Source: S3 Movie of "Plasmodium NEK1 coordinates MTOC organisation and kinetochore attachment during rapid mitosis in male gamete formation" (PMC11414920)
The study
The authors film where the NIMA-related kinase NEK1 sits in living parasites through the life cycle, and test its function, mainly while male gametocytes turn into gametes. In that step the genome is copied from 1N to 8N, with three rapid rounds of closed mitosis, in about 8 min.

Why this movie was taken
It is one of a set comparing NEK1 with markers of known structures. The cell is a live male gametocyte from a cross of two tagged lines, with no knockdown or drug treatment, filmed around 1 to 2 min after activation in ookinete medium. Green is NEK1-GFP; red is NDC80-mCherry, a kinetochore marker; blue is DNA stained with Hoechst. It is a single merged view, by fluorescence microscopy with a 63x oil objective. The methods give 5 s intervals for such time lapses and say all three signals fade by bleaching, so dimming is expected. There is no printed clock or scale bar.

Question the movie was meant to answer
How do the NEK1 and NDC80 signals behave over time, relative to each other and to the DNA?

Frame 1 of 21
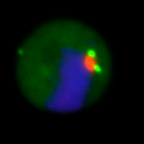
The male gametocyte is in the first of its three mitoses, with a short spindle apparently forming at one edge of its nucleus. In this closed mitosis the nuclear envelope stays intact and, as other work on *Plasmodium* shows, the chromosomes do not condense visibly. The microtubule organising centre (MTOC) spans that envelope: its cytoplasmic part carries basal bodies that template axonemes, and its nuclear part forms the spindle pole. Spindle microtubules attach to kinetochores, whose NDC80 binds the microtubule ends. The movie asks where the kinase NEK1 sits as this machinery divides.

NDC80 forms one compact cluster on the flank of the DNA, so the kinetochores are gathered together rather than spread through the nucleus. Two bright NEK1 foci sit at opposite ends of that cluster with little overlap, as expected if NEK1 marks duplicated MTOCs or spindle poles that have begun to separate, with the kinetochores between them. No tubulin or pole marker is shown, so the spindle itself is inferred. The Hoechst-stained DNA is still one broad mass, and the kinetochores have not split into two sets. NEK1 also fills the cytoplasm diffusely and is weak over the DNA. A fainter NEK1 focus at the far cell edge lies away from DNA and NDC80; its identity is unclear.

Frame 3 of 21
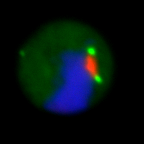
The spindle is now lengthening, and the kinetochores are being drawn out along it. The two NEK1 foci move steadily apart, their spacing growing about 1.8-fold over two frame intervals, or roughly 10 s at the stated frame rate. One focus does most of the travelling along the nuclear flank. Over the same interval NDC80 stretches from a compact cluster into a narrower, still unbroken bridge between them, as it does in other *Plasmodium* work. This supports reading the foci as separating poles, with NEK1 staying at the ends and NDC80 between.

The force probably comes from microtubule growth and motor-driven sliding, neither visible here. A spindle tilting into the image plane could exaggerate the lengthening.

The kinetochores have not resolved into two sets, and the DNA remains one mass, so spindle extension precedes any visible chromosome separation. The far NEK1 focus stays put without NDC80, so it takes no evident part in this spindle.

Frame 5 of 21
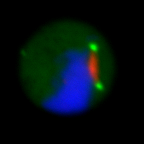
The spindle keeps elongating at a nearly constant pace, and the kinetochores spread along it without yet parting. The two NEK1 foci move nearly two-fifths farther apart over roughly 10 s, a gain in distance only slightly smaller than in the previous interval. Both foci now move outward, so the whole spindle is probably being pushed apart rather than one pole leaving a fixed partner.

NDC80 stretches into a longer, thinner bridge whose tapered ends reach toward the NEK1 foci. Its signal dims as kinetochores spread over a greater length, though bleaching contributes. Kinetochores are probably strung out at different positions along the microtubules rather than aligned in a tight plate, as electron microscopy of these gametocytes has shown (PMC7340582), but sister separation can't be resolved here.

NEK1 remains concentrated at the ends rather than spreading with NDC80, which strengthens the pole or MTOC reading. The DNA is still one mass beside the spindle. The far NEK1 focus loses about half its brightness above the surrounding cytoplasm, while the cytoplasm itself dims by only about a quarter from the start. Bleaching alone therefore doesn't explain its loss, and it is probably leaving the focal plane or dispersing.

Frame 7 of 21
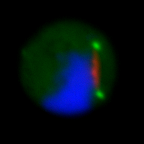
The spindle is still elongating without slowing, as if it has not yet reached its full length or met much resistance. The NEK1 foci move about a quarter farther apart over roughly 10 s, a gain in distance close to that of the previous interval. Steady growth in the length gained, rather than a sudden spring apart, fits continuous microtubule growth and sliding, though neither is labelled. The pole beside the bulk of the DNA again does most of the travelling, so outward movement is unequal between the poles.

The kinetochores follow the lengthening spindle. NDC80 thins and extends to near each NEK1 focus, but it is uneven, with its brightest patch still around the middle. Many kinetochores therefore probably lag between the poles, and two sets have not formed.

NEK1 dims at both ends without appearing along the bridge, which fits bleaching better than relocation onto kinetochores. The far NEK1 focus is now barely visible, and the DNA remains one mass.

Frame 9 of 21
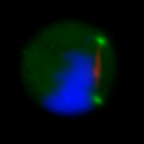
The spindle is still elongating at an undiminished rate, but the kinetochores are no longer keeping up evenly with both poles. The NEK1 foci move about a fifth farther apart over roughly 10 s, adding about as much distance as before. Both poles now travel outward by similar amounts, so the earlier inequality was not a fixed property of the spindle. Its axis also swings slightly as both poles come close to the cell periphery, so a curved boundary may be guiding them.

NDC80 still reaches the pole farther from the DNA, but a gap opens before the pole beside it. Its brightest patch stays near the middle, against the DNA, so many kinetochores probably lag there or have yet to be pulled poleward. Bleaching could instead hide a thin tail across the gap.

NEK1 does not follow NDC80 or fill this gap, which supports a polar rather than kinetochore location. Neither NDC80 nor the DNA has split in two.

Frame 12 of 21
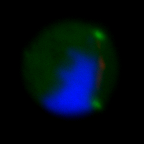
The spindle is still lengthening but has begun to slow, and its kinetochores are separating unevenly along it. The NEK1 foci move a bit under a fifth farther apart over about 15 s, so each frame now adds roughly two-thirds to three-quarters of the earlier distance. The poles may be meeting resistance from the cell or nuclear boundary. NDC80 also bows outward, away from the DNA and beyond the line joining the poles, suggesting that the spindle curves along that boundary.

The NDC80 bridge thins near the pole farther from the DNA, then leaves a small patch just inside that pole. Some kinetochores have probably arrived there. The brighter middle patch shifts slightly toward the same pole, while a faint tail points to the other without reaching it. Bleaching could hide a thin connection, so complete separation isn't established.

NEK1 stays at both ends, outside even the most poleward NDC80. The main DNA mass remains undivided, so kinetochore redistribution precedes any visible nuclear division.

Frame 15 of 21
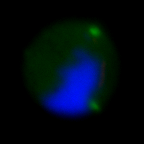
The spindle is nearing full extension and bending more strongly along the cell periphery. The NEK1 foci move only about 7% farther apart over roughly 15 s, around half the distance gained in the previous interval, with every step now small. The pole farther from the main DNA does most of the travelling, curving along the cell edge. NDC80 now bows farther outside the line between the poles, so that straight-line spacing probably underestimates spindle length.

A small NDC80 patch stays just inside the travelling pole. A faint thread still ties it to the middle strip one frame before the gap between them looks clear. Those kinetochores are probably moving with that pole while many remain between the poles. The brighter middle patch fades into a faint, even strip, which could mean spreading, bleaching or defocus, so full segregation isn't shown.

The main DNA mass leans toward the bowed spindle but stays undivided. A faint Hoechst patch, near this pole since the start, shifts the same way as the pole here. It stayed behind when the pole moved past it earlier, so it is more likely a lobe of the nucleus than chromatin pulled by that pole's kinetochores. NEK1 remains polar, with no visible transfer to NDC80.

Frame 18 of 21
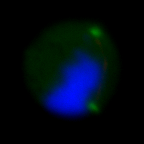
The spindle reaches its full extension and has just begun to shorten, while kinetochores remain spread between its poles. The NEK1 foci gain about 3% in spacing over the first two steps, then lose most of that in the third, ending less than 1% farther apart than about 15 s ago. Outward force may now be balanced by resistance from the cell or nuclear boundary, or microtubule sliding may have ended. One small step back could also be a slight tilt.

NDC80 now traces a faint curved thread from just inside the travelling pole, through a brighter middle patch, almost to the pole beside the DNA. The link reappears within one frame step as the total NDC80 signal stops falling and rises despite continued bleaching, so a focus change is more likely than rapid kinetochore movement. The gaps I described earlier were therefore probably at least partly a focus effect, and they don't establish kinetochore separation.

NEK1 caps both ends of this thread without visibly labelling it, strengthening the polar reading. The main DNA mass remains undivided, and the faint Hoechst patch stays beside the travelling pole.

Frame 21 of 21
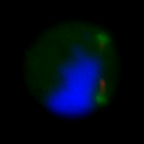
The kinetochores now resolve into two sets, the clearest sign of chromosome segregation in the movie. The thread parts one frame before the end, nearer the pole farther from the main DNA, and each half shortens toward its own pole. The longer half retreats step by step toward the pole beside the DNA and ends as a short rod; the shorter half ends touching the other NEK1 focus. In earlier work the NDC80 bridge likewise splits into two rods that contract into foci (PMC7340582). This directional movement supports separation better than the earlier gaps did, but defocus could still hide a thin link. Both sets brighten despite bleaching, and total NDC80 signal about doubles, so they are probably coming back into focus as well as compacting. Their unequal brightness doesn't show unequal segregation.

The NEK1 foci come about 19% closer over roughly 15 s. Both poles also shift sideways toward the bowed flank, which straightens the spindle with little movement of its middle. Straightening alone should widen the spacing, so the spindle is probably recoiling or tilting.

NEK1 stays mainly polar as NDC80 divides, though a faint NEK1 band now overlies the rod beside the DNA-side pole. That may be a small pool near the kinetochores, or blur or leakage between channels. The main DNA mass is still undivided. The faint Hoechst patch again does not follow its nearby pole.

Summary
At 0 s (frame 1), the kinetochores of this male gametocyte sit in one NDC80 cluster between two NEK1 foci, beside undivided DNA. The foci behave like spindle poles or MTOCs of a first-mitosis spindle, although no tubulin or pole marker confirms this. They separate steadily until about 40 s (frame 9), slow by 55–70 s and are farthest apart near 80 s (frame 17), about 4.7 times their starting distance. Microtubule growth and motor-driven sliding probably supply the force.

The kinetochores spread into a thin bridge along this axis, which starts to bow along the cell edge by 55 s (frame 12). By 95–100 s (frames 20–21), NDC80 splits into two sets that shorten toward their poles, ending as a longer rod near the pole beside the DNA and a small patch touching the other pole. The poles are then about a fifth closer than at their farthest, through recoil or tilt. The main DNA mass never divides, as expected if the nucleus stays whole while kinetochores segregate inside it. Times assume 5 s per frame.

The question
The movie answers the question clearly for relative position, but only partly for mechanism. NEK1 stays in two foci at the spindle ends while NDC80 stretches between them (frames 1, 5 and 9), and it remains there when NDC80 resolves into two sets (frame 21). The main signals are neighbours that touch at most. Only a faint NEK1 band overlies the NDC80 rod at the end, and blur or leakage between channels could cause it. Both foci and bridge lie at the flank of the DNA, which doesn't split with them. A weak diffuse NDC80 signal also covers the DNA at first and is gone by frame 8; it may be an unbound pool. NEK1 and NDC80 dim, and NDC80 partly recovers in the last frames, so focus changes as well as bleaching prevent judging amounts. One cell in merged view can't distinguish the nuclear from the cytoplasmic side of the MTOC, and defocus could hide a thin NDC80 link.

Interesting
1. A third NEK1 focus sits at the opposite cell edge without NDC80 and is almost gone by frame 9, fading faster than the cytoplasm. The paper's NEK1 and kinesin-8B movie has a similar NEK1 spot at the cell surface with no matching kinesin-8B focus. That makes a surface-bound pool or aggregate more likely than a basal body, though I'm unsure. A plasma-membrane marker together with the basal-body marker SAS4 would test this.

2. The kinetochore bridge parts off-centre, and the poles draw closer as the two sets contract. This could reflect asynchronous poleward movement with spindle relaxation. I'm moderately sure of the uneven split, but less of the shortening, because tilt could mimic it and the foci in the paper's NEK1-only movie keep separating for as long as they can be followed. Fast three-dimensional imaging with labelled tubulin would separate these.

3. Hoechst brightens about 1.4-fold by frame 5 and 1.5-fold by frame 9, then stays nearly level, contrary to the expected bleaching. It also rises in the paper's other movies; in the kinesin-8B one a neighbouring cell does not brighten, which argues against display scaling alone. Replication or dye uptake by the activated cell could contribute, so confidence in either is low. Raw integrated intensity through the whole nucleus, compared with replication-blocked cells, would test it.

